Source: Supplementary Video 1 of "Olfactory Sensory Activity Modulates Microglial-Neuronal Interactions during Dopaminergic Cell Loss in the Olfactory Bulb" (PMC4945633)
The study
The authors block one nostril of young adult mice for 7 days, which removes smell input to the olfactory bulb on that side, and ask whether microglia, the brain's resident immune cells, take part in what happens to dopaminergic neurons there.

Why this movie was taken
It is an example from the live imaging of microglia. It shows a single microglia in the olfactory bulb on the blocked side of an anaesthetised mouse, imaged by two-photon microscopy through thinned skull at the bulb's dorsal surface (glomerular layer). Microglia carry GFP (CX3CR1-GFP, green). The mice also carry tdTomato in dopaminergic neurons, but no red is seen in the frames checked. Single panel; z-stacks every 30 s for 10 min (20 frames). The paper's analysis used maximum projections; it is not stated whether this movie does. No scale bar or clock is seen; maximum soma diameter is given as 9.5 (unit garbled, presumably µm).

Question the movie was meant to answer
What, if anything, do the soma and processes of a microglia in the input-deprived bulb do over about ten minutes?

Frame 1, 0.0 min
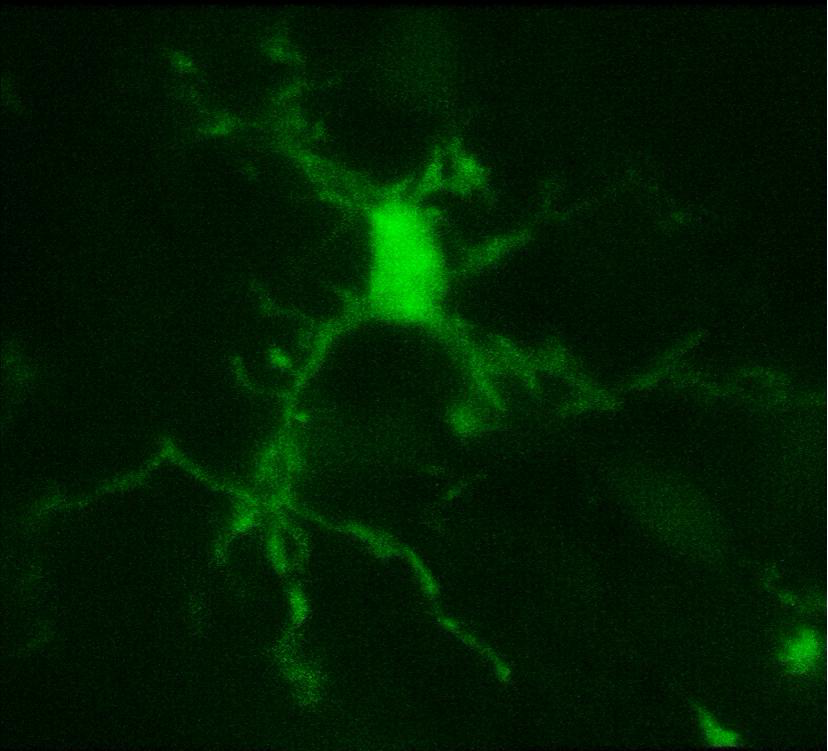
This microglia is the resident immune cell of a small territory in the glomerular layer, where olfactory nerve axons synapse onto bulb neurons, including local dopaminergic interneurons. In healthy brain, microglia typically keep the soma in place while actin-driven processes extend and retract, sampling synapses and cell bodies and sensing ATP and other signals through surface receptors. Activated cells often enlarge the soma and shorten or thicken their processes, and some engulf material. Seven days of nostril block has removed odour input here, so the question is whether this cell still surveys, reacts or moves.

At the start the cell is ramified. GFP fills a compact, elongated soma, brightest because it holds the most cytoplasm, and several primary processes that divide into finer branches, one forming a spray of long arms well away from the soma. Some tips are swollen or lobed, as exploring or contacting endings can be, but one frame cannot show whether they are active. Two processes curve around a rounded space about as wide as the soma is long. It is free of microglial GFP next to the soma but carries a faint haze in its far half, like the dim oval bodies elsewhere in the field, so it probably holds a neuronal cell body partly out of depth, though a capillary could lie there too. Branching alone does not rule out activation, and pieces that look detached may connect outside the imaged depth.

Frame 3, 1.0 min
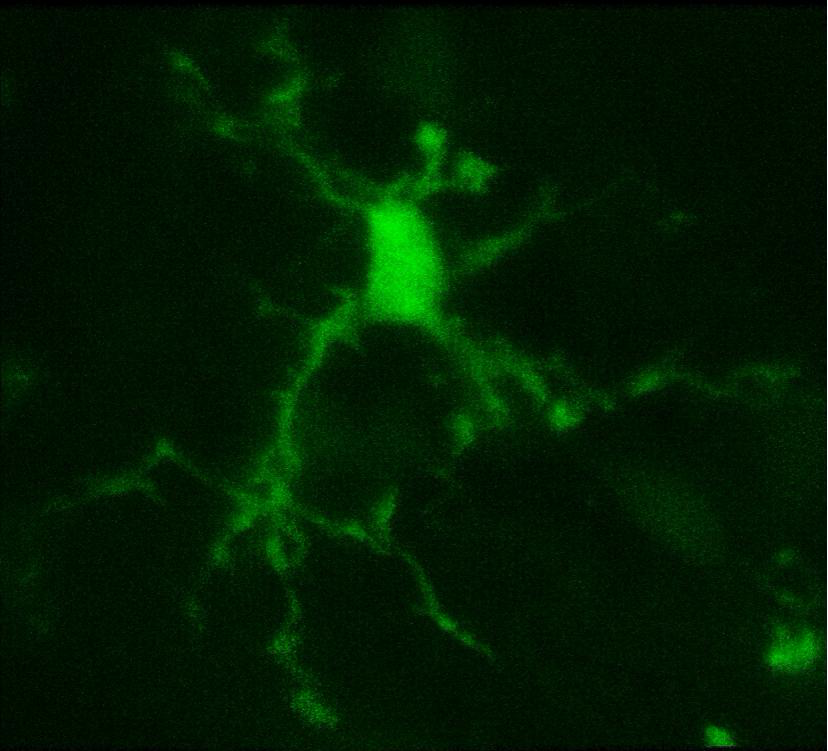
The microglia is actively surveying: its soma stays anchored while fine processes grow and withdraw within a minute. On one long arm of the distant spray, a swelling present at the start gives rise to a side branch by 0.5 min, which is thicker by 1.0 min and about half a soma length long. The same arm's far tip loses its bulb and pulls back slightly, while small twigs on the trunk beside the GFP-free space fade away. Near the soma, a looped ending opens into two bulb-tipped arms, and a rounded ending brightens on the opposite side.

Growth and loss side by side, with soma and main trunks steady, argue against simple drift, though single twigs could leave the imaged depth. Local actin assembly and disassembly probably drive this, with cytoplasm flowing into the bulbs. The swellings noted earlier thus include active sites. Changes in several directions suggest sampling rather than attraction to one source; no engulfment is visible.

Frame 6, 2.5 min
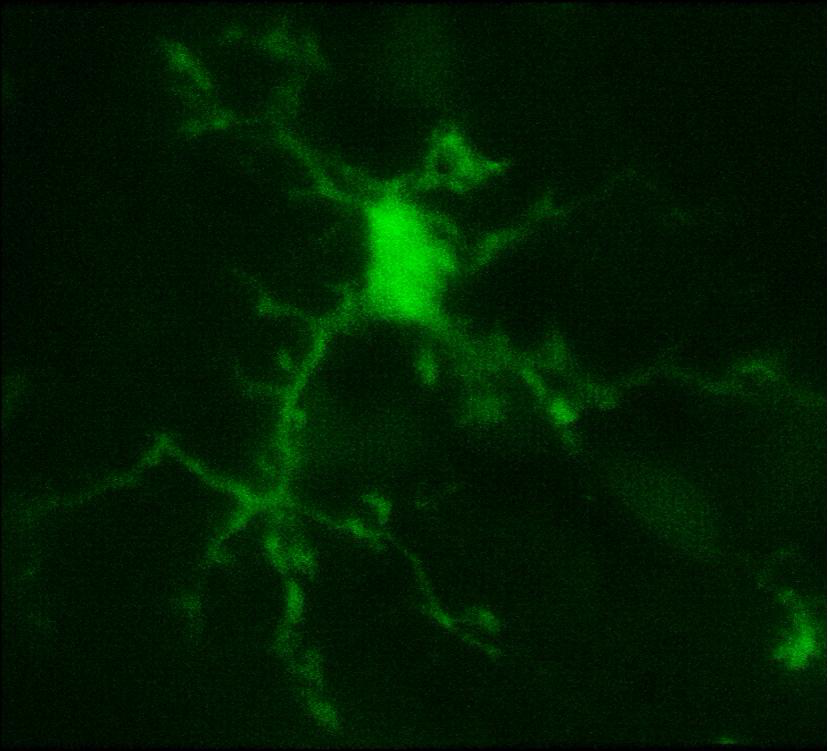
The microglia keeps remodelling while its soma stays put, and many of its probes last only a minute or two. The side branch that grew earlier on the distant spray shrinks to a short hook. Further out on the same arm, a thin twig sprouts by 2.0 min and has a swollen tip by 2.5 min. Small twigs also reappear along the trunk beside the GFP-free space, so the cell is replacing probes rather than simply losing them.

Near the soma, the two bulb-tipped arms become a ring by 2.0 min, which persists at 2.5 min. They may be wrapping a small unlabelled structure or just overlapping at different depths; nothing visibly moves inward, so this is not evidence of engulfment. On the other side of the soma, finger-like endings give way to a broader, fainter veil, probably a shift from filopodial to lamellar actin. By 2.5 min a bright bulb stands just below the soma, at the edge of the GFP-free space; it looks detached, but probably hangs on a neck too thin or deep to see. The soma bulges on one flank from 2.0 min, perhaps starting a new process, without translocating.

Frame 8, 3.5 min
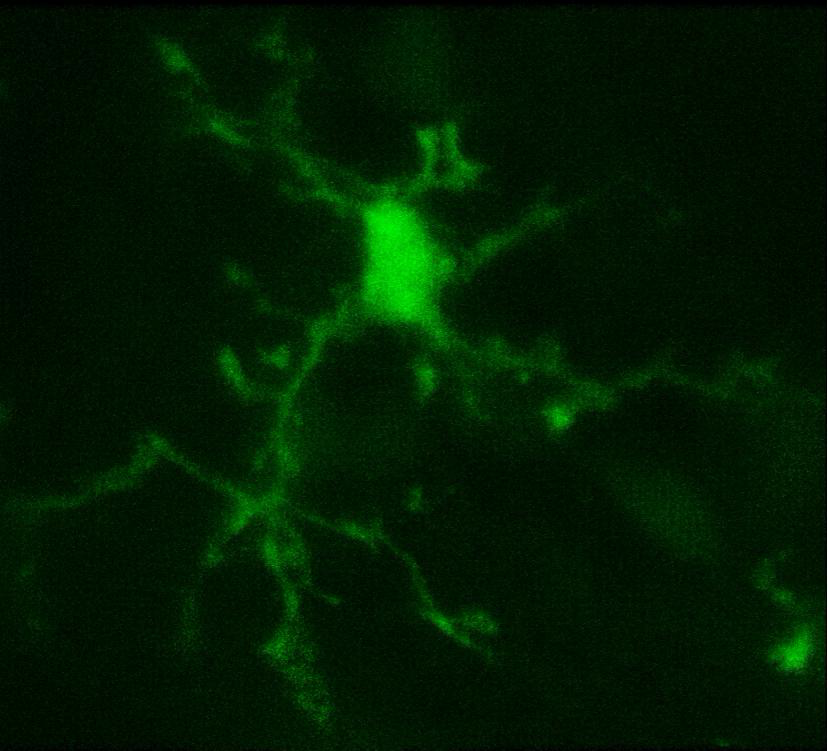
The microglia keeps redistributing its probes around a fixed soma, and its apparent enclosure near the soma proves temporary. The ring is still closed at 3.0 min but by 3.5 min has opened into two upright arms with a gap between them. That weakens the idea of a sealing phagocytic cup and fits brief contact, or arms overlapping at different depths.

The trunk beside the GFP-free space builds its outer probes quickly: a faint twig gains a swollen end by 3.0 min and becomes a thick hook by 3.5 min, probably as actin assembly pushes the tip out and cytoplasm fills it. Meanwhile, the distant spray loses its earlier hook, which thins to a loop and then a stub, while a fine twig appears on a neighbouring arm. The faint veil by the soma also shrinks, so that lamellar spread was short-lived. The soma's flank bulge narrows to a small knob, giving no support to a new major process.

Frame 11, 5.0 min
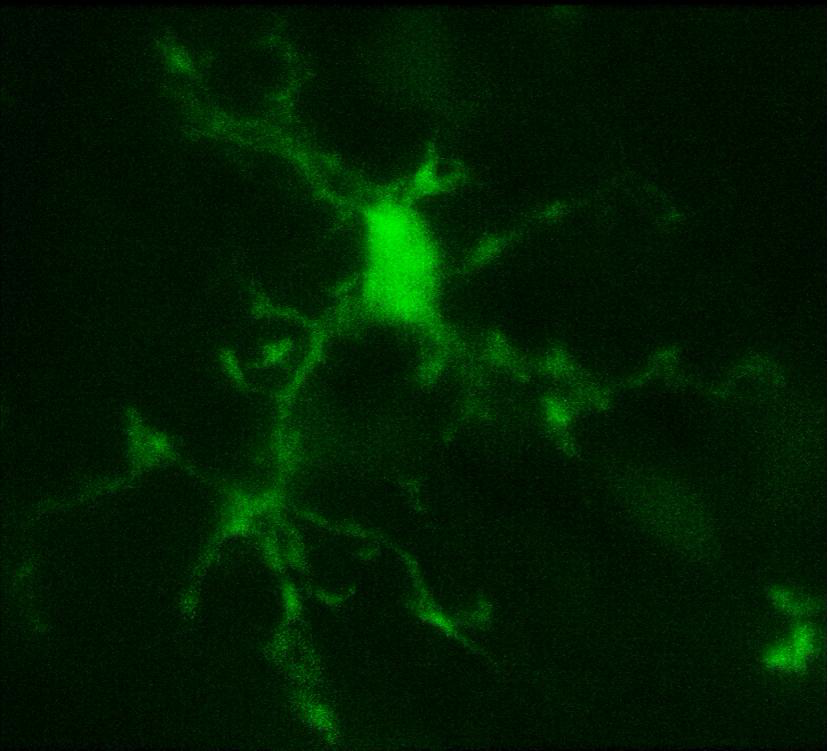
The microglia keeps trading one probe for another around an unmoving soma, and its looped ending near the soma now mostly withdraws. Of the two upright arms there, one is gone by 4.5 min and the other has shortened by 5.0 min, so the former ring leaves no sign of uptake.

On the distant spray, the bend in one long arm swells clearly by 4.5 min and becomes a triangular lobe with a new spike by 5.0 min, holding about twice the GFP it had at 4.0 min, while the arm beyond it loses more than half of its own. The cell is probably drawing cytoplasm from the outer arm into a new actin-driven branch point, though a depth shift could add to the dimming. On a neighbouring arm, the fine side twig fills to a club at 4.0 min and then thins into a curved hook.

Beside the GFP-free space, the thick hook thins as the twig next to it brightens and reaches almost to the hook at 4.5 min, before gathering into a compact ending. An ending that looked detached below the soma is joined to it by 4.0 min, through regrowth or a link re-entering the imaged depth. The flank knob briefly merges with the adjacent process, then disappears, so it was transient.

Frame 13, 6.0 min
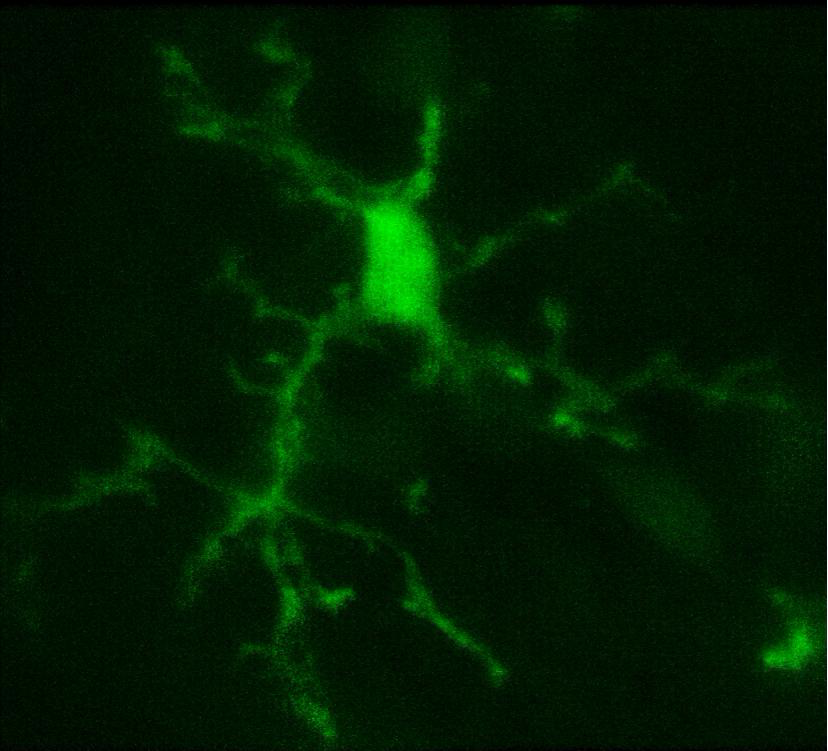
The microglia is simplifying some branched endings into single, longer probes while building new ones elsewhere, with its soma anchored. At the soma's upper pole, a short fork with a spike and a looped side arm resolves quickly: by 5.5 min the spike has lengthened by about a third of a soma length and the loop is a stub; by 6.0 min one upright process remains. The same trade occurs on the distant spray, where one arm loses its side hook as its faint tip fills and gains a bulb. Neighbouring branches may be competing for actin and cytoplasm, though nothing here measures that. A third arm goes the other way: its curved side hook thickens and brightens.

The triangular lobe at the bend shrinks and its spike fades to a faint stub while the arm beyond it thickens and puts out short twigs. Some cytoplasm has probably flowed back outward, but the bend still holds more GFP than before it swelled, so the cell has not dismantled this site.

Beside the GFP-free space, the thick hook thins to an arc. Across the soma, a bulb-tipped twig grows, and the spike on a rounded ending becomes a finger about two thirds of a soma length long. Growth in several directions still fits surveillance without a single target.

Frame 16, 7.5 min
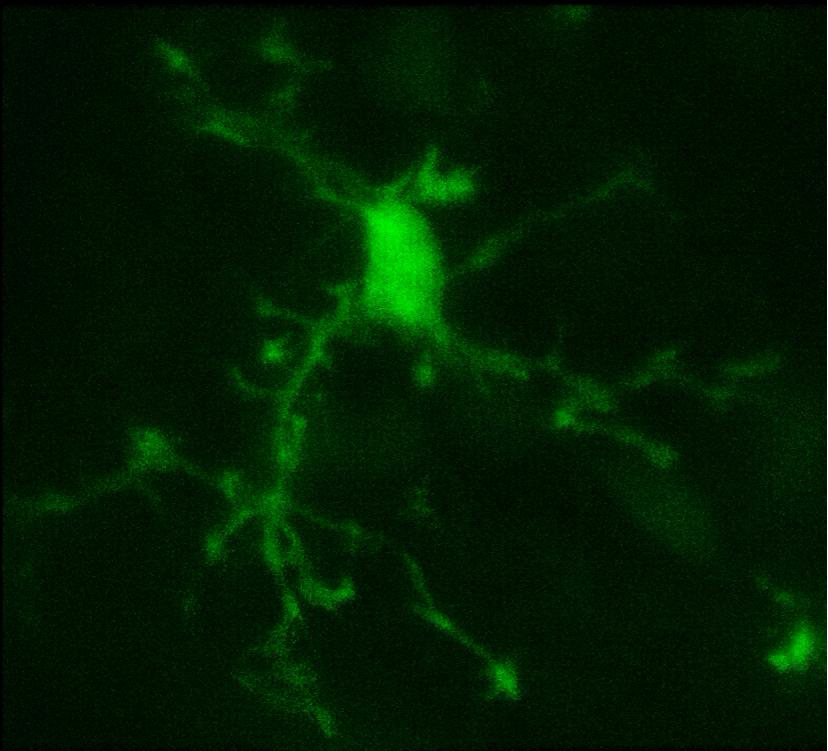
The microglia is redirecting its protrusions, and the upright process that looked consolidated at the soma's upper pole was itself only a passing probe. A bulge appears at its base by 6.5 min and is already a broad sideways lobe by 7.0 min, most of a soma width long, while the upright part still stands at nearly full length; only by 7.5 min has that shortened to a spike. The cell therefore builds the new protrusion before it gives up the old one, probably assembling actin at the base first, with cytoplasm then draining from the upright part.

At the lower pole, a veil spreads along the process by 6.5 min, splits into fingers by 7.0 min and withdraws by 7.5 min, leaving one bulb: another lamella lasting about a minute.

Across the soma, the bulb-tipped twig shrinks to a faint stub while the neighbouring finger lengthens to about one soma length and gains a bulb. On the distant spray, one tip swells into a lobed ending as its shaft thins, another frays into a faint mesh, and the lobe at the bend fills again. The apparent break in the thinning shaft may be a depth effect. The soma stays anchored, and no engulfment is visible.

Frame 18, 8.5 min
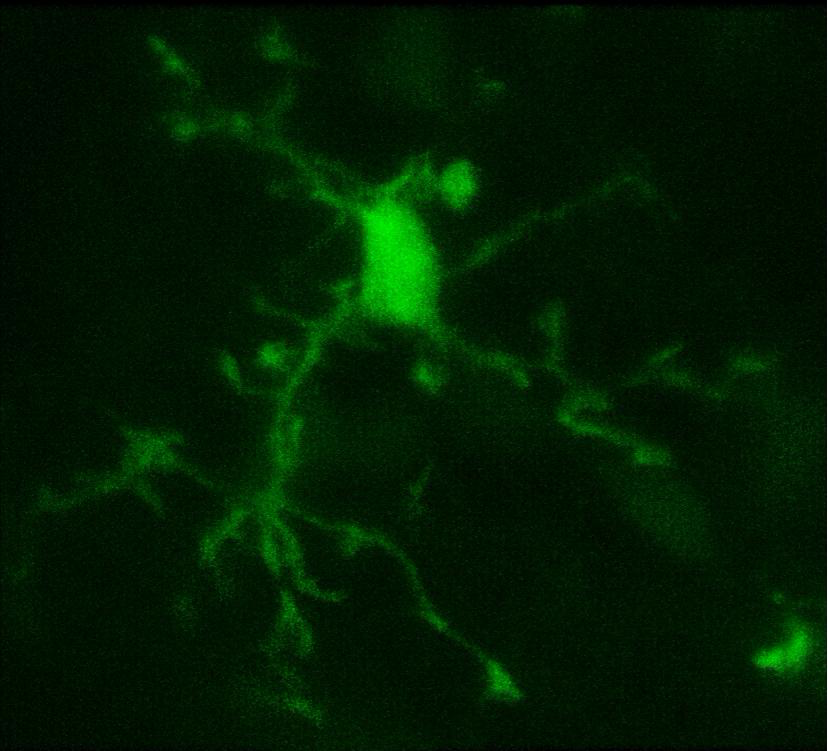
The microglia gathers its sideways protrusion at the soma's upper pole into a bulb while still sending out probes elsewhere. The broad lobe narrows by 8.0 min and is a bright, round ending by 8.5 min, as its neck dims and the neighbouring spike shrinks. Cytoplasm has probably drained from the neck into the tip. This could be a phagocytic ending, but no captured material or inward movement is visible. The apparent gap is more likely a thin or out-of-depth neck than a shed fragment.

The process leading away from the lower pole rebuilds a side branch where the bulb-tipped twig stood at 6.0 min: its stub carries a faint speck at 8.0 min and a club by 8.5 min, the whole about half a soma long. Beside the GFP-free space, the hook that had faded also refills in its old place. The cell thus reuses sites for its probes, or keeps thin remnants there that refill.

On the distant spray, the curved side hook thins and loses its bulb, while the lobe at the bend of another arm peaks at 8.0 min and then sprouts several spikes, as an active branch point would. The long shaft is continuous again by 8.0 min, so its lobed tip was never shed. The soma remains anchored.

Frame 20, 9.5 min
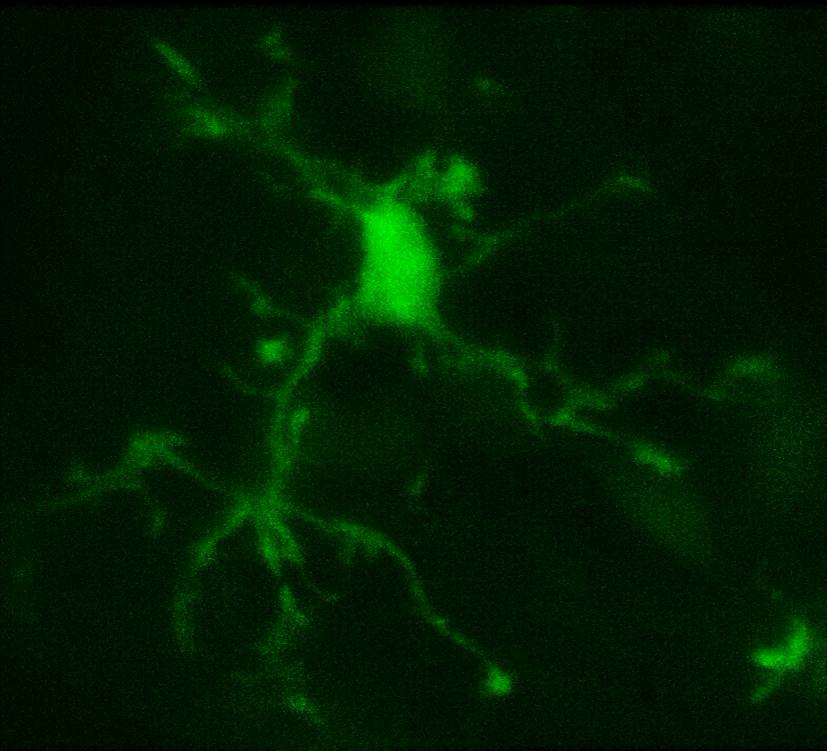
The microglia is still turning over its probes around an anchored soma as the recording ends. The round ending at the soma's upper pole regains a visible neck by 9.0 min, so it was not shed. By 9.5 min it has become lobed, with a small finger pointing toward a neighbouring process that has grown a short twig. This looks like renewed actin-driven protrusion rather than uptake.

On the process leading away from the lower pole, the club thins to a thread by 9.0 min; the older bulb below the soma is still bright then and shrinks to a faint stub only at 9.5 min. A blunt branch nearby thickens, then extends by 9.5 min toward the base of the long finger across the soma, which keeps a bright tip. Beside the GFP-free space, the refilled hook thins again while the rounded ending next to it stays bright. On the distant spray, a bulb-tipped spike appears at 9.0 min and is gone by 9.5 min, while another arm lengthens or refills.

Over about ten minutes, this input-deprived cell surveys in many directions without migrating or visibly engulfing anything. One cell without a control cannot show whether deprivation changed that activity.

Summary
This microglia surveys its territory by keeping its soma and main trunks in place while rebuilding its fine processes, probably through local actin assembly and cytoplasmic flow. At 0.0 min it is ramified, with trunks curving around a space that probably holds a neuronal cell body. By 1.0 min it is both growing and withdrawing twigs. At the soma's upper pole, one process forms a ring (2.0-3.0 min), opens into arms (3.5 min), partly withdraws (5.0 min), extends an upright probe (6.0 min), builds a sideways lobe before giving that probe up (7.0-7.5 min) and ends as a lobed bulb (9.5 min). Veils beside the soma form and disappear around 2.5 and 6.5 min. Across the soma, a finger starts at 5.0 min, reaches about one soma length with a swollen tip by 7.5 min and is kept to the end. On the distant spray, the bend of one long arm swells by 5.0 min, shrinks only partly by 6.0 min, then grows to its largest at 8.0 min and sprouts spikes by 8.5 min. Gains and losses occur together on many branches, and the area the cell covers stays within about 4% of its starting value.

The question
The movie answers this clearly for one cell, but only partly for the deprived bulb. The soma keeps its place relative to a dim, unmoving cell-like body nearby and changes only slightly in outline, with a brief flank bulge at 2.0-4.5 min. Processes extend, retract, branch and swell in several directions. Many changes last one or two minutes, but some endings, such as the finger, last several. The upper-pole sequence (2.5, 5.0, 7.5 and 9.5 min) and the finger (5.0 to 7.5 min) show this best. I saw no migration, convergence on one target or engulfment; the ring reopened without visible uptake. Still renders from the same study show microglia in blocked bulbs contacting dopaminergic neurons, and one wrapping such a neuron, but those neurons are not visible here. Without a control or baseline, the movie cannot show whether deprivation altered this behaviour or what the processes touched. Anaesthesia may matter too: isoflurane lengthened microglial processes in living cortex (PMC6513965) but suppressed surveillance in slices (PMC5783715). Some losses may be depth shifts.

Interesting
1. Some sites are reused. One spray arm has a bulb at its tip at 0.0 min, lacks it at 2.5 and 5.0 min, and has it again at nearly the same place at 7.5 and 9.5 min. The hook on the trunk is present at 0.0, 3.5 and 8.5 min but almost gone at 1.0 and 6.5 min, and the bulb-tipped twig of 6.0 min returns on the same stalk at 8.5 min. The cell may be revisiting particular synapses, or thin remnants may refill. I am confident of the recurrence, not the cause. Longer imaging with labelled synapses could test this.

2. The finger across the soma ends in a swelling beside a dim oval body, at 7.5 and 9.5 min, and is kept while shorter probes come and go. This may be contact with another cell. Confidence is low, because depth overlap could look the same. Neuronal labelling with three-dimensional reconstruction would help.

3. GFP at the bend and in the arm beyond it tends to change in opposite directions from frame to frame (correlation of changes -0.65 over 19 intervals), suggesting that cytoplasm moves between compartments. Confidence is moderate, since a tilt or local depth shift could also do this. Volumetric imaging with photoactivatable GFP and an F-actin reporter could separate flow, actin growth and depth effects.

